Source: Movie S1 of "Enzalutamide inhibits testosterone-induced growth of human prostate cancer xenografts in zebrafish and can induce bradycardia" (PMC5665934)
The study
The authors graft human prostate cancer cells into zebrafish embryos to test testosterone and the anti-androgen enzalutamide. Separately, in embryos without grafts, they test how enzalutamide and the potassium-channel blocker terfenadine affect survival and heart rate.

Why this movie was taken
It is the control in a set of three, the others showing enzalutamide and terfenadine. One live Tg(myl7::eGFP)/casper embryo (transparent line; green = eGFP in heart muscle) is filmed after 24 h in vehicle (1% DMSO). The caption says 72 h post-fertilization; whether that is the age at filming or at the start of treatment is unclear. Single green-fluorescence panel, inverted compound microscope, opening title card "Vehicle Control". Images are stated to be taken every 200 ms, with playback at 25 frames/s and about 0.3 times real speed; these figures do not fit together easily and many frames are repeats, so real timing is uncertain. No clock or scale bar is mentioned.

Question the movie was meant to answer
What do the rate and rhythm of the heartbeat look like in a vehicle-treated embryo, for comparison with drug-treated ones?

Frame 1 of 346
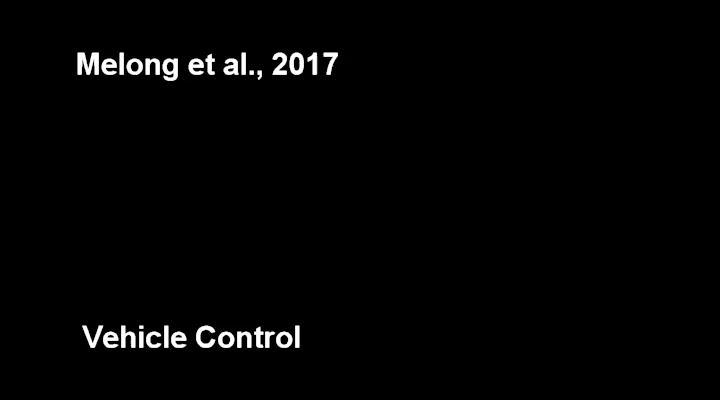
The system is the heart of a zebrafish embryo about three to four days old: a thin-walled atrium that fills from the sinus venosus and a thicker ventricle that pumps into the outflow tract. In zebrafish at this stage, pacemaker cells at the venous inflow start each beat. The impulse spreads from cell to cell through gap junctions across the atrium, slows at the atrioventricular canal, then sweeps the ventricle, so the chambers contract in sequence. Calcium entering during each action potential triggers myosin to pull on actin, and potassium currents, including the hERG-type current, repolarize the cell so that it can fire again. Terfenadine blocks that current; in other zebrafish work, such block delays ventricular recovery and can make the ventricle skip every second atrial beat.

The myl7 promoter drives eGFP in cardiomyocytes of both chambers, so the reporter will outline the muscle wall and show its movement, but not voltage or calcium directly. This embryo received only 1% DMSO for 24 h, so its rate and its atrium-to-ventricle coupling set the baseline for the drug-treated fish.

The heart's present state is unknown, because this frame holds only the "Vehicle Control" title card and no tissue.

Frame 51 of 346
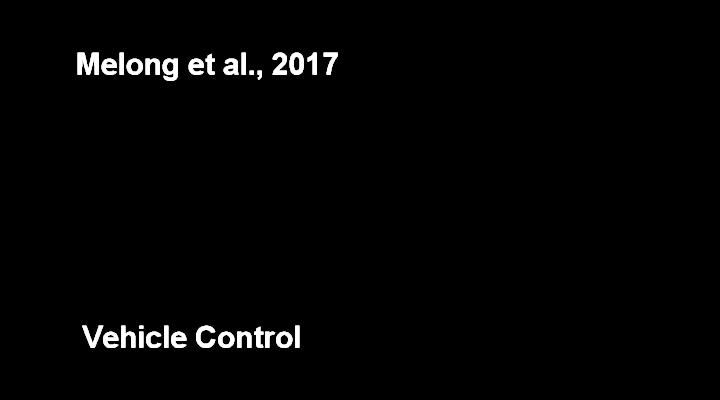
The heart is still out of view: the title card remains at frame 51, with no eGFP-labelled muscle, so neither beat rate nor atrium-to-ventricle coupling can be judged yet. The dark field here says nothing about the heart, neither that it has stopped nor that the myl7 reporter is weak, and these frames should not be counted as recording time when beats are tallied.

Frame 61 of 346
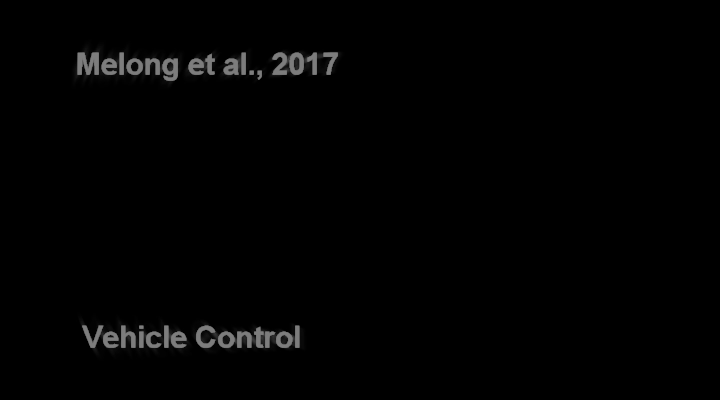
The heart is still not visible, so this interval adds nothing about its rhythm: the title card is only fading out, and no eGFP-labelled atrial or ventricular wall shows through it yet. The loss of brightness belongs to the edited title, not to the myl7 reporter. If the recording now fades in the same way, the first rise in eGFP signal will also be an editing effect; it should not be read as cardiomyocytes switching on the promoter or as a chamber filling or contracting. Beat counting should therefore start only once the muscle wall is at steady brightness, and should rest on movement of the chamber walls, with atrial and ventricular contractions scored separately so that one-to-one coupling can be tested.

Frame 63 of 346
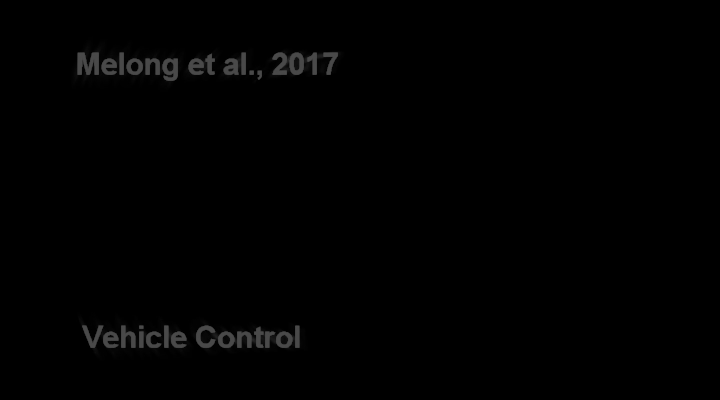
The heart has still not come into view: through frame 63 the title card only dims further, and no eGFP-labelled atrial or ventricular wall appears behind it. This interval therefore tells us nothing about pacemaker rate, conduction between the chambers or contraction in the DMSO-treated embryo, and the baseline for the drug comparison remains unmeasured.

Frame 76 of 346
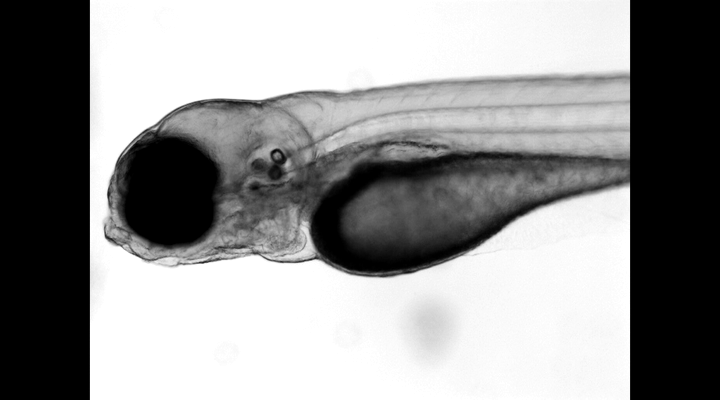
The heart now has its anatomical setting: it lies in the pericardial cavity beneath the throat, between the jaw and branchial region and the front of the yolk. There it can receive venous blood returning over the yolk and pump it forward toward the gill arches. The pericardial sac is small and fits closely around the heart, without obvious swelling, and the trunk is straight. This argues against gross fluid build-up from failing circulation after 1% DMSO, though mild dysfunction could be missed.

The large remaining yolk and forward-reaching jaw fit an embryo about three to four days old. The eye stays opaque because casper fish keep retinal pigment while lacking most body pigment, leaving the heart region translucent.

This view is transmitted light, so it shows the chambers as shadows and outlines rather than as eGFP-marked muscle. One still view cannot give beat rate, contraction phase or atrioventricular coupling.

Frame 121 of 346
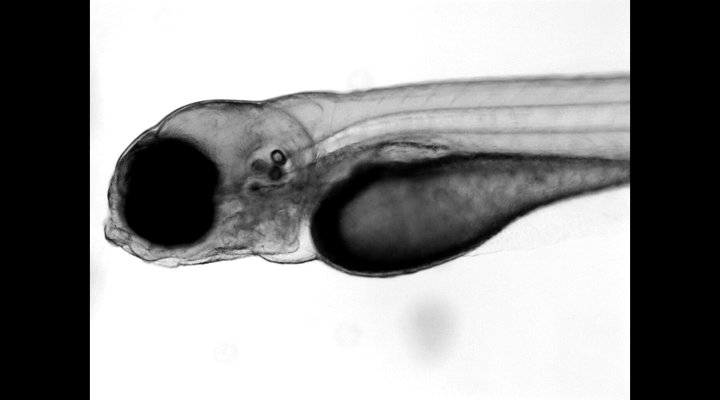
The heart is beating: the ventricle, probably the rounded chamber against the ventral pericardium, fills, empties, refills and empties again. Its wall bulges toward the yolk most at about frame 81, draws inward until 96 to 99, bulges again at 106, and is small once more by 116 to 121. As it shrinks, clear pericardial fluid widens between heart and yolk while the outer sac and body stay almost still, so this is cardiac contraction rather than a twitch.

When the ventricle is small, the region above and behind it looks darker, probably because the atrium is filling with light-absorbing red cells. It is palest at 76 and 101, just before the ventricle is fullest at 81 and 106, as expected if the atrium empties into the ventricle and then relaxes first. The sequence fits an impulse delayed at the atrioventricular canal, but the boundary between the chambers is too faint to prove one-to-one coupling.

Ventricular recovery after contraction shows repeated relaxation in DMSO. The two fillings lie about 25 frames apart, and as each recorded image is held for five frames, one beat spans about five images. That shows a complete beat without a skipped one, but two fillings cannot establish regularity.

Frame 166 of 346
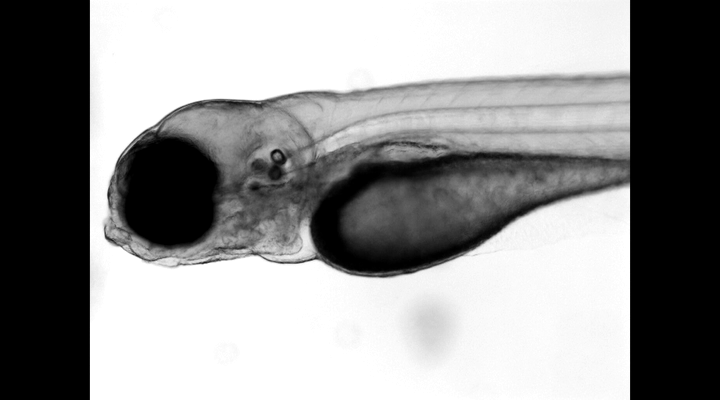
The ventricle keeps cycling between filling and ejection, so the myocardium is still recovering well enough to contract again. From its emptied state it refills by frame 131, and through 136 its rounded wall pushes into the clear pericardial space. It is drawn in by 141, smallest at about 151, full again from 156 to 161 and shrinking at 166. The two filled states reach a similar size, which argues against a marked beat-to-beat loss of filling.

At 121 and 146 to 151 the probable atrial region above and behind looks darker, then lightens as the ventricle fills and turns grainy, probably with blood cells. It is palest at 131 and 156, as the ventricle first becomes full, and darkens again within the next recorded image, so the atrium probably begins to refill before the ventricle has emptied. The repeat strengthens the case for alternating chambers, but still does not prove one-to-one conduction.

Filled states since 81 come about 25 to 28 movie frames apart, with no extra or missing ventricular beat between them, so the rhythm is fairly regular at this coarse sampling of about five images per beat. With the timing uncertain, I would not convert this to beats per minute.

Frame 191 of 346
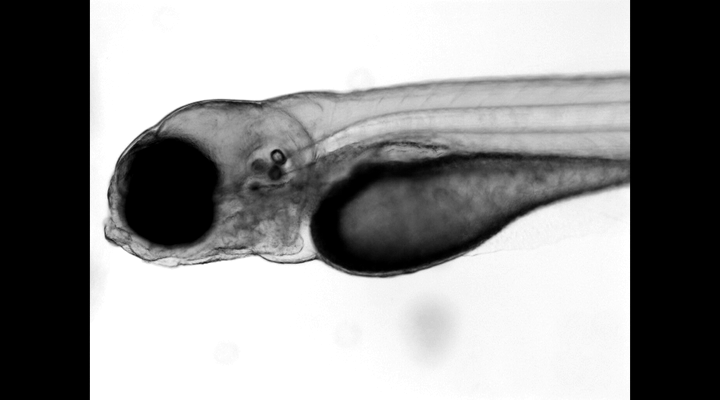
The ventricle completes another cycle, emptying, refilling and starting to contract again. Its wall draws away from the yolk through frame 171 and the chamber is smallest at 176 to 180. By 181 it bulges again and looks grainy, probably with incoming blood cells, and by 186 it is fullest; at 191 it is already drawing in.

Most of the refilling happens between two successive recorded images, at 176 and 181, and is complete by 186, about ten frames in all. Emptying from the filled state at 161 took about fifteen. Such quick filling fits an atrium actively squeezing blood through the atrioventricular canal; in other zebrafish larvae the ventricle widens little until atrial contraction begins, and that contraction is the main determinant of filling (PMC8771564). The probable atrial region, dark at 171 to 176, lightens sharply at 181 as the ventricle fills, which supports this. With only five images per beat the difference in speed is rough, and the clear fluid around the heart also reflects the atrium's own size.

The fullest states at 161 and 186 lie about 25 frames apart, within the earlier range, and look similar in size. No skipped ventricular beat is evident, but one-to-one coupling remains unproven.

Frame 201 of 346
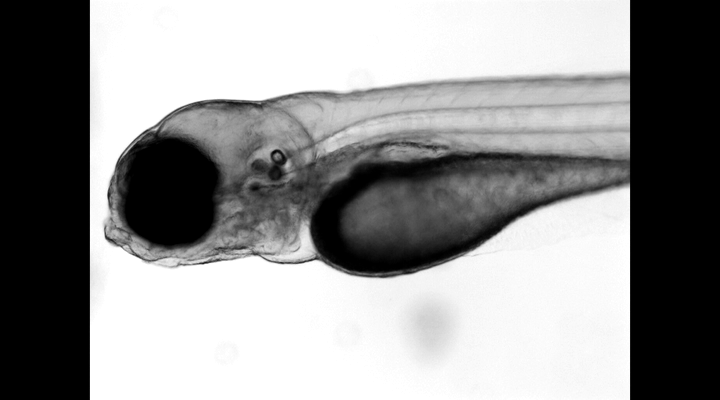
The ventricle is in its ejection phase, continuing the contraction that was under way by frame 191. Its rear wall draws away from the yolk by 196 and stays withdrawn at 201, while the clear pericardial fluid around it widens. The chamber also loses much of the grainy texture it had at 191, which probably means that blood cells are leaving through the outflow tract. The outflow itself is not resolved.

Most of the visible inward movement at the lower rear wall occurs before 196, with little further shift there by 201. These are two separately recorded images, so the pause is real at this sampling, and the ventricular muscle may be holding tension near the end of ejection. The probable atrial region above and behind looks somewhat darker by 201, consistent with venous blood refilling the atrium during ventricular contraction.

This is part of one beat, so it supports the alternating sequence but adds no new beat interval and does not test one-to-one conduction.

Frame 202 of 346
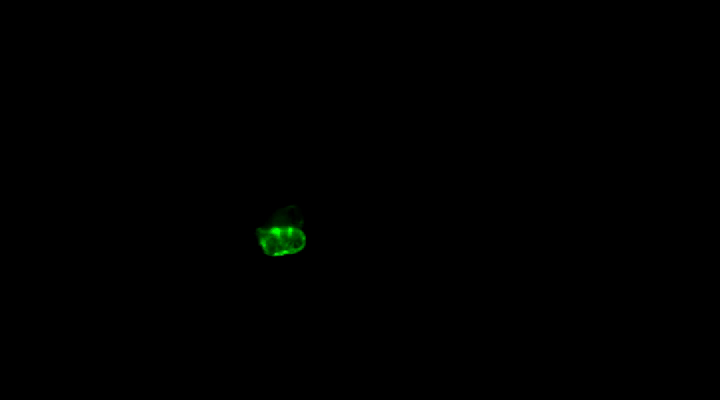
The heart muscle itself is now visible, and it supports the chamber identities inferred earlier. Myl7-driven eGFP outlines a strongly labelled ventricle against the ventral pericardium, with a much fainter, thin-walled chamber above it that is probably the atrium. The dim atrium probably reflects its thinner muscle and a position deeper or out of focus, so it does not show weaker contraction or weaker promoter activity.

The ventricular wall forms a bright rim around a darker interior, as expected for muscle enclosing a blood-filled lumen. Patches inside the rim may be early trabeculae, the muscle ridges that other work shows forming at about this age, or wall seen face-on. The tapered front corner probably leads to the outflow tract.

The view cuts from transmitted light to fluorescence, so the signal's appearance is not promoter activation and the ejection seen at 201 cannot be continued into this frame. Beat intervals should be counted afresh from here, with both chambers now potentially scorable.

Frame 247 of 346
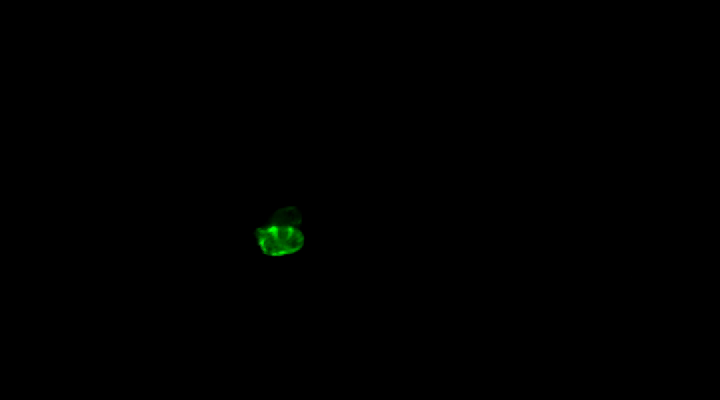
The atrium and ventricle contract in alternation through nearly two cycles, now shown directly by their myl7-labelled walls. The ventricle is full at frame 202, smallest at 212 to 216, nearly full by 222 and fullest at 227, smallest again at 237 to 241, and nearly refilled by 247. As it empties, the faint upper chamber widens into a thin rim around a dark lumen. As it refills, that chamber draws in and its wall looks denser. It is most compact at 222, one recorded image before the ventricle is fullest at 227, when it has already begun to widen again. This order, upper chamber first and ventricle next, strengthens its identification as the atrium, and each ventricular filling has its own atrial contraction, as expected for one-to-one conduction.

The ventricle's rear wall moves most while its front corner stays nearly fixed, probably anchored at the outflow tract. The eGFP looks brighter in the contracted ventricle because the same labelled muscle is packed into less area; it does not report calcium.

Full states at 202 and 227 lie 25 frames apart, or five recorded images, with no visible ventricular pause.

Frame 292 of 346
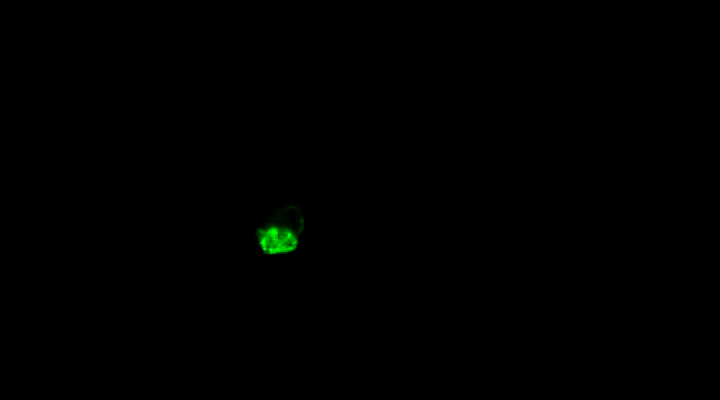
The two chambers keep alternating through another full cycle and the next ejection. The ventricle is fullest at frame 252 to 256, shrinks to its smallest by 262 to 267, is full again at 277 and is small once more by 287 to 292. The atrium is compact whenever the ventricle is full. By 282, when the ventricle is only partly emptied, the atrium has already widened to a thin rim, so it relaxes and probably takes in venous blood while ventricular ejection is under way. This fits an impulse that reaches the ventricle after the atrium.

In the filled ventricle, two strongly labelled bars flank a darker gap on the wall facing the atrium. The gap is widest at 272, while the atrium is compact and the ventricle is still filling, and narrowest at 262 and 287 during contraction, when the bars sit roughly a third closer together. A gap that opens for inflow and narrows in ejection suggests muscle at the edges of the atrioventricular opening, though trabeculae are possible.

The fullest states at 252 and 277 are similar, 25 frames apart, and each has its own atrial emptying, with no dropped ventricular beat. The beat ending at about 252 ran slightly longer than its neighbours, by roughly one to two movie frames; whether that is a real small variation in the pacemaker interval or in image timing cannot be told.

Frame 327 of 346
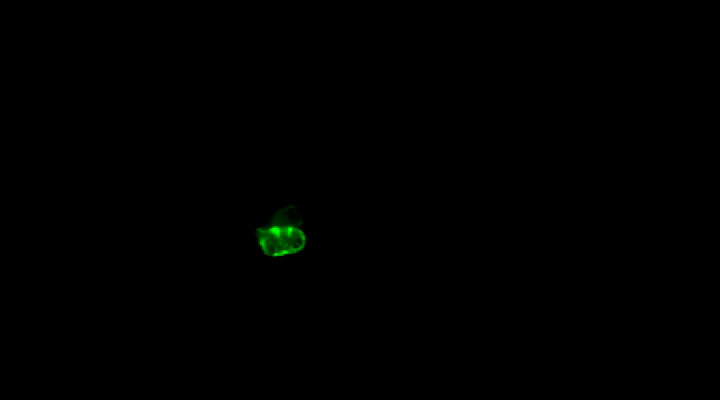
The ventricle completes another full beat and refills again, each time as the atrium empties. Between frames 292 and 298 the atrium collapses from a wide, thin rim to a compact chamber while the ventricle regains most of its size. The ventricle is fullest at 302 to 306, shrinks at 307, is smallest from 312 to 321, regains most of its size at 322 and is full again by 327, when the atrium is compact once more.

Emptying and refilling take about the same time here: the labelled rear wall passes through nearly the same positions on the way in as on the way out, about two and a half recorded images each way. The quicker refilling suggested in transmitted light therefore does not recur in the labelled wall. Atrial contraction still coincides with most of the ventricular filling, which fits a ventricle loaded mainly by the atrium.

The shape at 327 nearly matches that at 302, suggesting that the ventricle relaxes to a consistent filled volume. From 202 to 327 the ventricle makes five cycles, averaging 25 frames each, and every filling has its own atrial emptying. This is good evidence for steady one-to-one coupling in DMSO. If playback is 0.3 times real speed, it would be about 200 beats per minute, near the 171 ± 6 reported for untreated 72 h embryos (PMC13262856), but the timing is not certain enough to rely on.

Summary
The embryonic zebrafish heart pumps by contracting its atrium and ventricle in sequence. In work on other embryos, venous pacemaker cells start the impulse, which is delayed at the atrioventricular canal before reaching the ventricle.

Only the fading title card appears before frame 76. From frames 76 to 201, transmitted light shows the heart beating between jaw and yolk in a snug pericardium without obvious swelling. The ventricle is full near frames 81, 106, 131 to 136, 156 to 161 and 186. The probable atrium is palest as the ventricle fills and darkens as it empties, which suggested that the chambers alternate.

From frame 202, myl7-driven eGFP shows the muscle wall directly. The ventricle is full at about 202, 227, 252, 277, 302 and 327, and continues into another contraction before the movie ends. The atrium is most compact just before or at each filling, and widens into a thin rim around its lumen as the ventricle empties. The muscle therefore contracts and recovers repeatedly. The fluorescence reports wall position, not voltage or calcium.

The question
The movie answers the question partly. Rhythm is clear: from frames 202 to 327 the ventricle makes five cycles, averaging 25 frames each, and each filling accompanies its own atrial emptying. This supports steady one-to-one coupling, with no pause or dropped ventricular beat. Frames 76 to 201 agree, at about 26 frames per beat, though with less distinct chambers. Each recorded image is held for five frames, so a beat is only about five images and only gross irregularity could be seen; one cycle, ending near 252, is longer by roughly one to two frames.

Absolute rate is likely but not certain. Five held frames last 200 ms in playback, which is probably what "every 200 ms" describes. At 0.3-times playback, images would then be about 60 ms apart and the heart would beat about 190 to 200 times per minute, close to the 171 ± 6 reported for untreated embryos at 72 h (PMC13262856). If images were really 200 ms apart, the rate would appear to be near 60, implausibly slow, or the beat would be aliased.

In the companion enzalutamide movie, with the same five-frame hold, a beat takes about 55 to 65 frames in both views, so that embryo looks much slower than this control. The terfenadine movie is less clear: motion recurs about every 25 frames in transmitted light but about every 45 in fluorescence. With one embryo each, these are comparisons, not measured drug effects.

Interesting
1. The atrium reaches its most compact state at or just before the ventricle is fullest, and has widened while the ventricle is still contracting (clear at 222 to 227 and 277 to 282). Atrial contraction may drive most ventricular filling, as found in other larvae (PMC8771564). Confidence is moderate. The ventricle seemed to refill faster than it emptied in transmitted light, but its labelled wall moves almost symmetrically, so filling speed alone is not evidence. High-speed imaging of wall motion and blood cells would test it, as would stopping atrial contraction selectively.

2. Two strongly labelled bars flank a gap on the ventricular wall facing the atrium. The gap is widest while the atrium empties (272, 297, 322) and about a third narrower in contraction (262, 287, 312). They may be muscle bordering the atrioventricular opening, or early trabeculae. I am confident of the structure but not its identity. Light-sheet imaging with an endocardial or valve marker would distinguish these.

3. The ventricle's rear wall moves several times farther than its front corner. The outflow end may be tethered, or contraction may be regionally uneven. The pattern is clear in this projection, but its cause is uncertain. Three-dimensional strain mapping alongside calcium or voltage imaging would separate tethering from uneven activation.

